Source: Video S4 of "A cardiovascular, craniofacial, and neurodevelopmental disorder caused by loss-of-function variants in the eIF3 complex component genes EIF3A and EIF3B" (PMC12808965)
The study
The authors collected patients carrying variants in EIF3A or EIF3B, made zebrafish with CRISPR mutations in the orthologous genes eif3s10 and eif3ba, and examined their development, including heart shape and function.

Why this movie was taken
It is the unmutated reference, a wild-type (eif3s10+/+) sibling at 3 days post-fertilization (label: 72hpf), for comparison with mutants. The fluorescent heart is shown in false colour (dark purple low, yellow high); the reporter is not named for this video, but is probably the paper's Tg(myl7:EGFP) heart line. PyHeart4Fish software adds a cyan box labelled Ventricle and a red box labelled Atrium, each with an area in µm²; the smaller dashed boxes are not explained. Single panel; embryo treated with PTU to prevent pigmentation. Recorded at 25 frames per second (40 ms exposure), 500 frames; the printed clock runs from 0.04 to 19.96 s. Scale bar 50 µm.

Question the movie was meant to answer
How do the atrium and ventricle of this embryo beat over time, in rate, rhythm, strength and relative timing?

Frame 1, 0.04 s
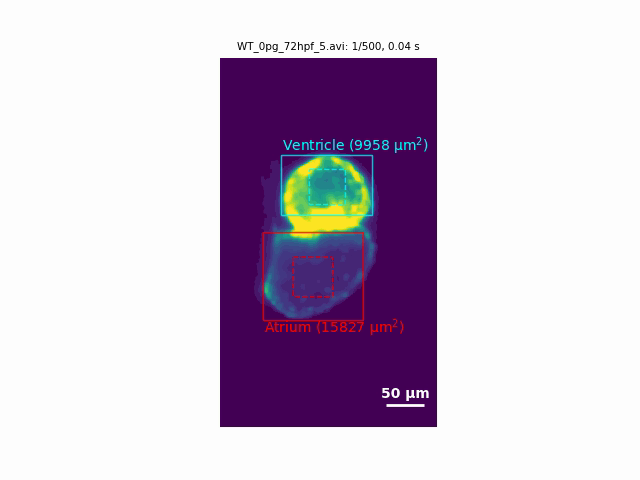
This is the two-chambered heart of a wild-type zebrafish at 3 days, a muscular pump already driving the circulation. Blood collects in the thin-walled atrium, passes the atrioventricular canal into the thicker ventricle, and leaves through the outflow tract. From other work, pacemaker cells at the venous inflow start each beat; the impulse crosses the atrium, slows at the canal and then sweeps the ventricle [PMC7914448, PMC4161048], so the atrium empties before the ventricle squeezes. In each cardiomyocyte, calcium entry triggers actin–myosin shortening. This embryo sets the normal rate, rhythm, strength and chamber delay against which eif3 mutants, whose translation initiation may be impaired, can be judged.

The signal, probably GFP in cardiomyocytes, marks the muscle wall rather than blood or calcium. The atrium appears well filled, its dim wall stretched around a broad lumen, while the ventricle is compact and roundish with a much brighter wall, brightest at its base beside the canal, where muscle is probably folded or seen edge-on. This suggests atrial diastole with the ventricle well contracted, but a single frame cannot show whether it is still shortening or has begun to relax. The printed areas describe boxes that leave out the canal region and miss part of each chamber, so they are not true chamber areas.

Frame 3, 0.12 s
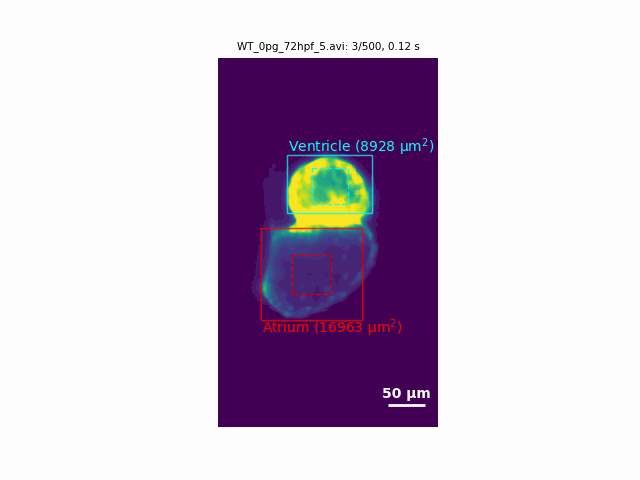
The ventricle is in systole, squeezing blood toward the outflow tract while the relaxed atrium goes on filling for the next beat. The ventricle was therefore still shortening at 0.04 s. Its outline narrows and its dim central region shrinks as the bright wall closes in. The box area falls by about 10%, mostly in the first 40 ms, so shortening may be nearing its end. The wall probably brightens because shortening cardiomyocytes thicken and pack the same reporter more densely; new GFP could not accumulate this fast. Much of the contracted wall is at the top of the display range, so the size of the brightening cannot be read.

The atrium's box grows by about 7%, almost entirely because its canal end moves toward the ventricle, while its far wall barely shifts. The contracting ventricle is probably pulling the atrioventricular junction toward itself, stretching the atrium and helping draw in venous blood. The opposite phases fit normal alternation, with the canal presumably closed to backflow, though neither valve nor blood is visible.

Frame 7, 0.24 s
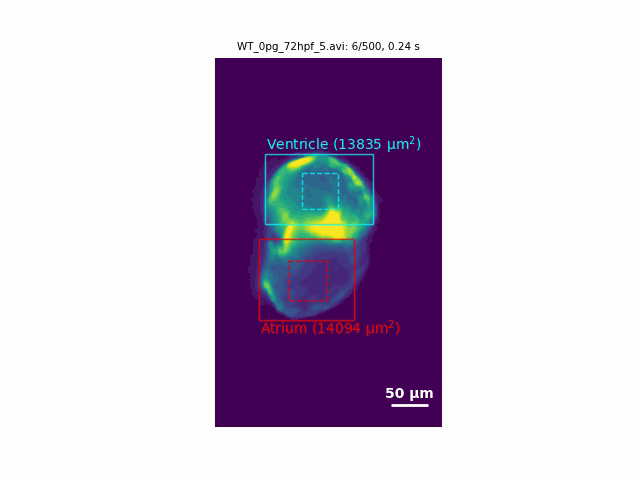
The ventricle passes from end-systole into diastole and fills rapidly. Its box area starts to rise after 0.12 s, supporting the earlier suggestion that shortening was nearly over. It grows only about 9% by 0.20 s, then jumps about 42% in the next 40 ms. The expansion is one-sided: the brighter flank swings outward by roughly 30 µm, already moving while still thick and bright at 0.16–0.20 s, whereas the opposite flank hardly moves. Both flanks then dim together as their cardiomyocytes lengthen and thin, probably because calcium is pumped back into stores and cross-bridges detach.

The bright band at the ventricular base separates into a strand and a patch, probably as the junction tilts and stretches. The atrium starts its contraction before the ventricle has finished filling: the side wall beneath the swinging ventricular flank brightens at 0.20 s, while the atrium is still full, and more strongly by 0.24 s. Only between those frames does the chamber shorten, mainly from its canal end, so atrial shortening and recoil of the relaxing ventricle probably move the junction together. The atrial box's collapse at 0.20 s was a tracking failure: the atrium was still full.

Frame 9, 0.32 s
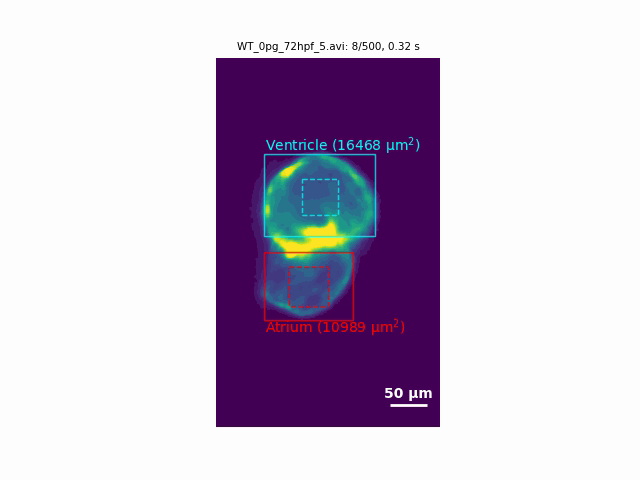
The atrium is now in systole, topping up a relaxed ventricle that reaches the end of filling. The ventricular box grows another 23% by 0.28 s, mostly as its base moves toward the atrium, and then levels off; the 3% dip that follows is too small to call contraction. Its wall has become thinner and dimmer around a broad lumen, as expected of stretched, relaxed cardiomyocytes.

The atrial box shrinks by about 19% in the first 40 ms and only 4% in the next. Contraction travels across the chamber: the side wall that brightened first is already fading at 0.28 s, the wall next to it is then at its brightest, and the far wall and the free side wall on the opposite side peak at 0.32 s. The free side wall also moves inward by roughly 15 µm, so its muscle is shortening actively. This order fits an impulse spreading from one side of the atrium; in other work the dominant pacemaker at 72 hpf is a small group of cells at the inner curvature of the venous pole [PMC7914448]. Whether the first side is that site here is a guess, because the inflow is not identified. Blood is probably being driven through the canal, though no flow is visible.

The strand and patch at the ventricular base close up into a band while the atrium is still emptying, when the canal should be open, so the band's shape does not report canal opening.

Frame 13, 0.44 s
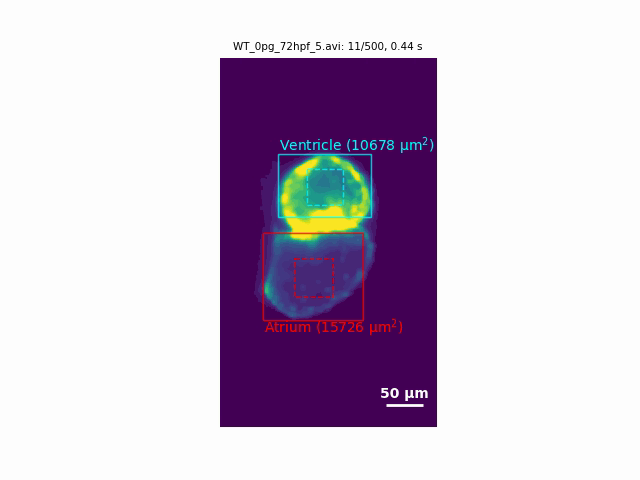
The ventricle enters its next systole and ejects blood, while the atrium relaxes and refills. The ventricular box shrinks by 12–15% every 40 ms, about 35% in total. The shortening is lopsided in this view: the flank that swung outward during filling moves in by about 17 µm and the base is drawn about 24 µm toward the nearly stationary far wall, while the opposite flank hardly shifts. Its wall brightens on both flanks as the cardiomyocytes shorten and thicken, so any spread of contraction across the ventricle is not clearly resolved at 40 ms per frame. The decline has not levelled off, so systole continues.

The atrial box grows 23%, 13%, then only 2%, although the visible outline is still widening slightly in the last step. The free side wall moves outward early and dims, so the muscle is relaxing; the receding junction stretches the chamber further, supporting the suction idea. Venous filling is slowing but probably not complete.

The 3% ventricular dip at 0.32 s may therefore have been the first shortening. Ventricular contraction follows the start of atrial emptying by roughly 0.1 s. The heart is nearing its 0.04 s state, suggesting a cycle slightly over 0.4 s, provisionally about 140 beats per minute.

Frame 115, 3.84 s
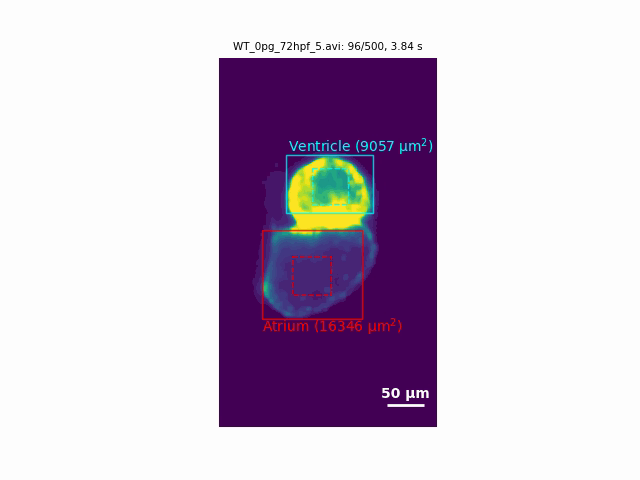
The heart keeps the same rhythm and strength, and at 3.84 s it is in late ventricular systole with the atrium nearly refilled. Between 0.44 and 3.84 s the ventricle fills and contracts eight times, with fillings 0.40–0.44 s apart, the spread expected from 40 ms sampling. This gives about 0.42 s per beat, or roughly 144 per minute, and refines my estimate. Every beat is present, which indicates a steady pacemaker and reliable passage of each impulse through the canal.

In the last of these beats the ventricle fills to about 17,100 µm² as the atrium empties to about 11,000, both close to the first beat, so contractile strength is maintained and the chambers still alternate. The one-sided ventricular expansion also recurs: the same flank swings outward while still bright, then thins along with the opposite flank. A fixed motion of the chamber, such as turning in view or freer movement on one side, explains this better than slower relaxation of one region. The atrial wave returns too, with one side wall brightest at 3.56 s and the opposite free side wall at 3.64–3.68 s, so its direction is reproducible. The atrial box collapses again at the same phase with the atrium full, confirming a tracking failure.

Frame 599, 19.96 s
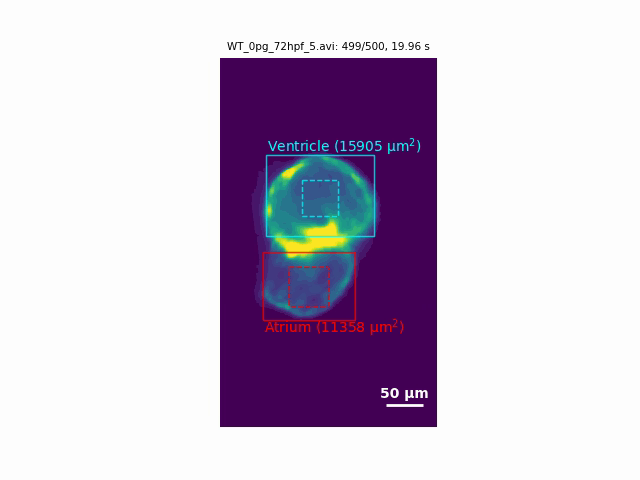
After about 16 s more of beating, the heart is at the opposite phase from the previous frame: the ventricle is nearly full and the atrium nearly emptied. The ventricular wall is thin and dim around a broad lumen, as expected of lengthened cardiomyocytes, while the atrium's free side wall has moved inward and its muscle signal has brightened. The chambers have therefore kept their reciprocal pattern.

The ventricular box (15,905 µm²) has just come down from 17,017 one frame earlier, so the ventricle is starting its next contraction as atrial emptying ends, the turning point seen near 0.32 s. Both the peak and the atrial minimum (11,358 µm²) match the earlier beats. In between, the ventricle filled 39 times, always 0.40–0.44 s apart, without a dropped or extra beat, and its full and contracted outlines varied by only 1–2% from beat to beat with no meaningful decline. Pacemaker rate, conduction to the ventricle and contractile strength thus all held steady.

Forty-seven beats of about 0.42 s link this frame to 0.32 s, again about 144 per minute. The reference is thus a fast, regular, alternating heartbeat; blood flow and valve competence remain unseen.

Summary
This wild-type heart works as two muscular pumps in series, beating in opposite phases. From 0.04 to 0.12 s the ventricle finishes systole: its cardiomyocytes shorten, so the wall thickens and the reporter brightens. Meanwhile the relaxed atrium fills, stretched as the ventricle draws their junction toward itself. The ventricle relaxes and fills from 0.12 to 0.28 s, widening fastest between 0.20 and 0.24 s. The atrium begins contracting at about 0.20 s, before ventricular filling ends. Its shortening passes from one side wall to the opposite free side wall, and it is nearly empty by 0.32 s. The next ventricular systole runs through 0.44 s while the atrium refills.

The beat at 3.44–3.84 s repeats this sequence with similar extremes. Across the whole movie the ventricle fills 48 times, evenly spaced to 19.96 s, with no gap or progressive slowing. Its full and contracted outlines vary by only 1–2%. This supports a steady pacemaker and sustained contraction over 20 s. Electrical activity, calcium, valves and blood flow are not shown.

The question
The movie answers rate and rhythm clearly, strength and timing partly. The 47 intervals over about 19.6 s give 0.42 s per beat, or 144 per minute. No beat is dropped and every interval is 10 or 11 frames (0.40–0.44 s); smaller irregularities would be missed.

Ventricular box area falls from about 17,100 to 9,060 µm² (47%) and atrial area changes from 16,350 to 11,000 µm² (33%) around 3.44–3.84 s. Following the visible outlines instead, including muscle the boxes leave out, each chamber shrinks by about 40% per beat. These are relative measures of strength, not ejection fractions; the boxes omit the canal region, and atrial tracking fails for one or two frames in nearly every beat. Atrial emptying leads ventricular contraction by roughly 0.1 s (0.20–0.32 s), a mechanical delay measured coarsely.

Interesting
1. Atrial contraction travels. One side wall brightens first, then the far wall, then the free side wall, about 0.1 s from first to last, in the average of all beats. This fits an impulse starting at one side of the venous pole, where other work places the dominant pacemaker at this age [PMC7914448]. The order is clear; the pacemaker link is a guess, since the inflow is not identified and wall folding could alter brightness. Voltage imaging with a marker of the inflow ring would test it.

2. The ventricular base and one flank do most of the moving, while the opposite flank and the far walls of both chambers hardly shift, and the atrium lengthens from its canal end during ventricular systole. The moving flank looks slow to relax because it stays bright as it swings out, but measured along the wall the two flanks dim at nearly the same time. The ventricle may help fill the atrium by suction. The motion is clear; suction is a moderate guess. Tracking red blood cells, or optically stopping ventricular contraction alone, would test it.

3. The ventricle stays much brighter than the atrium even when relaxed, and a bright band persists at its base, changing shape each beat. This could reflect thicker or folded muscle, or stronger reporter expression. The pattern is certain, its origin uncertain, and the brightest muscle exceeds the display range, so the true difference is unknown. Imaging stopped hearts in three dimensions with a membrane marker would compare wall thickness with reporter signal per cell.

